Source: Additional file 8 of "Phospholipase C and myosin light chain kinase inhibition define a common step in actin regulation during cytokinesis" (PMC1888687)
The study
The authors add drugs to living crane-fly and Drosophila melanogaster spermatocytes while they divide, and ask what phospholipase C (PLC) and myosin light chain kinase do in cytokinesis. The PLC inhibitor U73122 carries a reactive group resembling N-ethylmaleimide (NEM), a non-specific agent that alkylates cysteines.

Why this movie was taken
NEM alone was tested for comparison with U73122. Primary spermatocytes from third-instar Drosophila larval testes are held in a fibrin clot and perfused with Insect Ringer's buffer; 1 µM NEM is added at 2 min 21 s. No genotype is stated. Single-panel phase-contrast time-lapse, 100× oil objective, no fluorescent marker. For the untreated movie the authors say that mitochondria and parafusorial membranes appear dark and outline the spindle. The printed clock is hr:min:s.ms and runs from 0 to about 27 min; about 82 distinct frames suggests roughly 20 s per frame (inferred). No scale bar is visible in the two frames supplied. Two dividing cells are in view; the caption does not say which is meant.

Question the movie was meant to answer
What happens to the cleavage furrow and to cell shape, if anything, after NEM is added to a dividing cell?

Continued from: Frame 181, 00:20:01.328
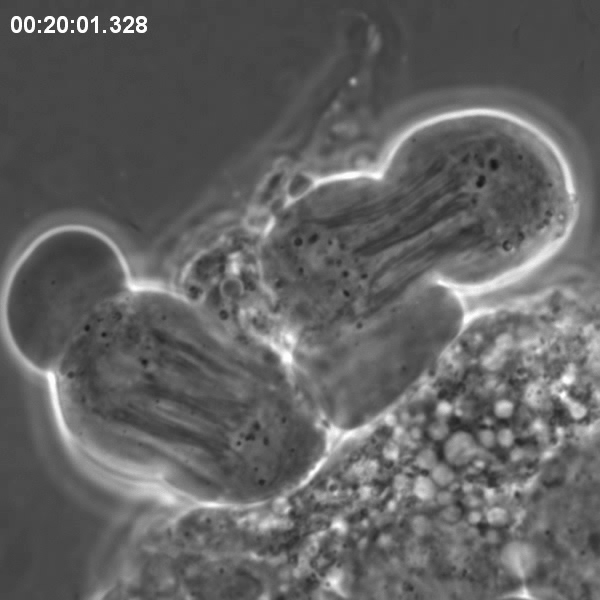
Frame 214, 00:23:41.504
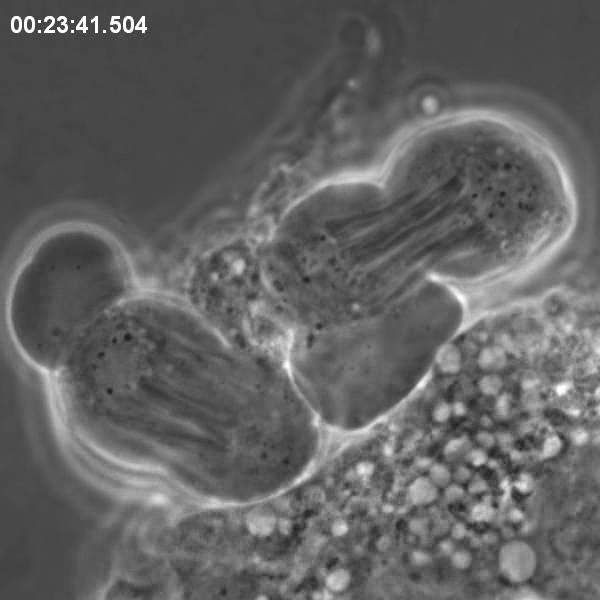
The leading spermatocyte still cannot complete division 21 minutes after NEM addition. Its ring keeps both notches folded in, and they end up roughly a tenth closer, but focus drifts steadily and the margins soften. Similar narrowing at 19:41 proved mostly optical, so I would claim a maintained furrow, with slow constriction only possible. Mitochondrial and membrane bundles still cross the waist uncut.

Both blebs stay inflated and nearly granule-free, with no clear retraction. The leading cell's bleb remains limited by the furrow on one side and now shows a rounded margin pressed against the second cell's inner pole; this may be slight spreading or simply a different focal level. Persistent blebs still fit poor reassembly of cortical actin.

In the second cell, granules surround a pale zone near the outer pole, strengthening the case for a re-forming nucleus. A slight inner cleft reappears opposite the outer step, so its shallow furrow probably persists and its earlier disappearance was at least partly optical.

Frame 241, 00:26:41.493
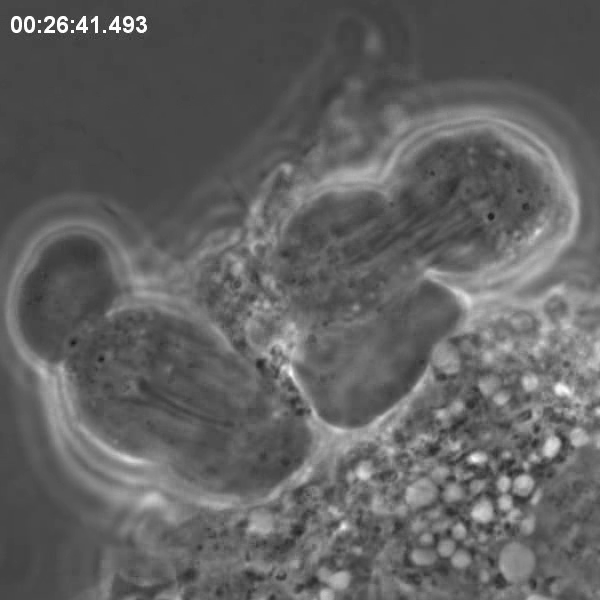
Cytokinesis is still unfinished 24 minutes after NEM addition. The leading spermatocyte's ring keeps both notches folded in but brings them no measurably closer, so the slow constriction I left open at 23:41 gains no support. Mitochondrial and membrane bundles still cross the waist uncut. Their gradual fading, and the sparser granules at the outer pole, accompany softening margins and so probably reflect focus drift rather than spindle breakdown.

The second cell's outer step and slight inner cleft blur out, so neither regression nor progress can be claimed. Both blebs remain inflated and nearly granule-free; the outer one's apparent shrinkage comes with a widening halo and is not convincing retraction.

Overall, the furrow was held without completing, while polar membrane bulged and stayed out. This fits cysteine alkylation weakening cortical actomyosin or limiting membrane supply. In the study's movie of a Drosophila spermatocyte given U73122, the furrow instead flattens within about four minutes. Alkylation by this dose of NEM can therefore accompany stalled ingression, but it does not reproduce that regression.

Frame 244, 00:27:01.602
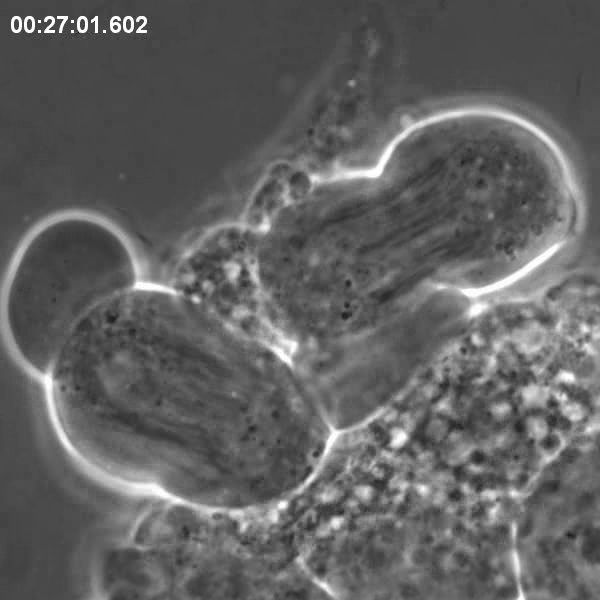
The leading spermatocyte ends the movie, nearly 25 minutes after NEM addition, with its furrow held but far from complete. A focus jump sharpens its margins and shows both notches still folded in across a broad waist, about as wide as in the sharp view at 14:01. The waist looks wider than 20 s ago, but reopening that fast is unlikely, so the earlier narrowing was largely optical. Mitochondrial and membrane bundles run crisply through it uncut, confirming that their fading at 26:41 was defocus and that spindle organisation survives.

The outer bleb is now at its largest, about a tenth wider than in the sharp view at 20:01, with a broader base, so membrane has gone on separating from the cortex. Granules stop along a smooth arc at its base that continues the second cell's rounded outline, the best support yet for a detached cortex left behind as a sieve. The inner bleb is likewise nearly granule-free and lies flattened against the second cell.

That cell keeps a shallow outer step without a clear inner cleft, and a pale round zone, probably a nucleus, near its outer pole. A similar zone was there soon after NEM was added, so it does not show how far meiotic exit has progressed.

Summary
A cytokinetic ring pulls membrane inward at the equator, while cortical actin elsewhere must hold the membrane against internal pressure. At 0:00 one spermatocyte was already furrowing; by 1:01 to 1:41 its neighbour had a one-sided equatorial cleft, so both had probably started before NEM. NEM entered at 2:21, when defocus briefly hid both cells. The poles were smooth until 4:01. At 4:21, two minutes after NEM, a bud appeared at the second cell's outer pole and another at the leading cell's inner pole. Both grew fast, then more slowly. The inner bleb reached the furrow by about 15:21 and stopped there; the outer one was still widening at 27:01, when it was nearly twice as wide as at 7:01. Neither retracted. Most apparent narrowing of the leading waist came and went with focus. Between sharp views it narrowed by about a fifth overall: roughly a tenth by 3:41, about another tenth between 7:01 and 14:01, and not measurably after that. Mitochondrial and membrane bundles still crossed both equators at the end, and neither cell divided.

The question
After NEM, the leading furrow neither regressed nor completed: its notches were still folded in at 3:41, 7:01, 14:01, 20:01 and 27:01, around uncut bundles. The second cell's shallow furrow never clearly advanced; contact with the cell below may shape its outer step. Cell shape changed clearly, through large, lasting polar blebs in both cells. In the study's untreated Drosophila spermatocyte, the mitochondrial bundles gather to a single node about 20 to 22 minutes after furrowing starts, whereas here they stayed spread across the waist for at least 27 minutes; that cell also carried a small polar bleb throughout, but it stayed small. In the study's U73122 movie the furrow flattened within about four minutes. NEM therefore probably stalls ingression and weakens polar cortex, but does not reproduce the regression seen with U73122. Each comparison rests on one cell, the doses differ (1 µM NEM, 10 µM U73122), and NEM's target remains unknown.

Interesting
1. Cytosol filled the blebs but granules largely did not, stopping along a smooth arc that continued the cell's outline, clearest at 27:01. Detached cortex may remain as a sieve. I am moderately confident of the boundary, less of its composition. Imaging actin, myosin and a membrane marker together would test it, as would asking whether actin reassembles beneath the bleb membrane after NEM is washed out.

2. The inner bleb spread along the leading cell but stopped at the furrow. Septins and anillin, which sit in the contractile ring of these cells and bind membrane phosphoinositides (PMC8870657), may anchor equatorial membrane more firmly than polar membrane. Confidence is moderate, since neighbouring tissue also confines the bleb. Isolated cells with depleted anillin or septins, or laser-cut rings, would show whether the barrier fails.

3. The furrow held while polar membrane peeled away, so NEM may spare the ring's grip on the membrane but not its power to constrict. Alkylated myosin, or too little new membrane, could each explain this; the movie cannot separate them. Confidence is low. Tracking myosin and vesicle delivery at the furrow after NEM would tell them apart. Pale zones near the poles are probably nuclei, but some were visible before NEM, so they say little about meiotic exit.

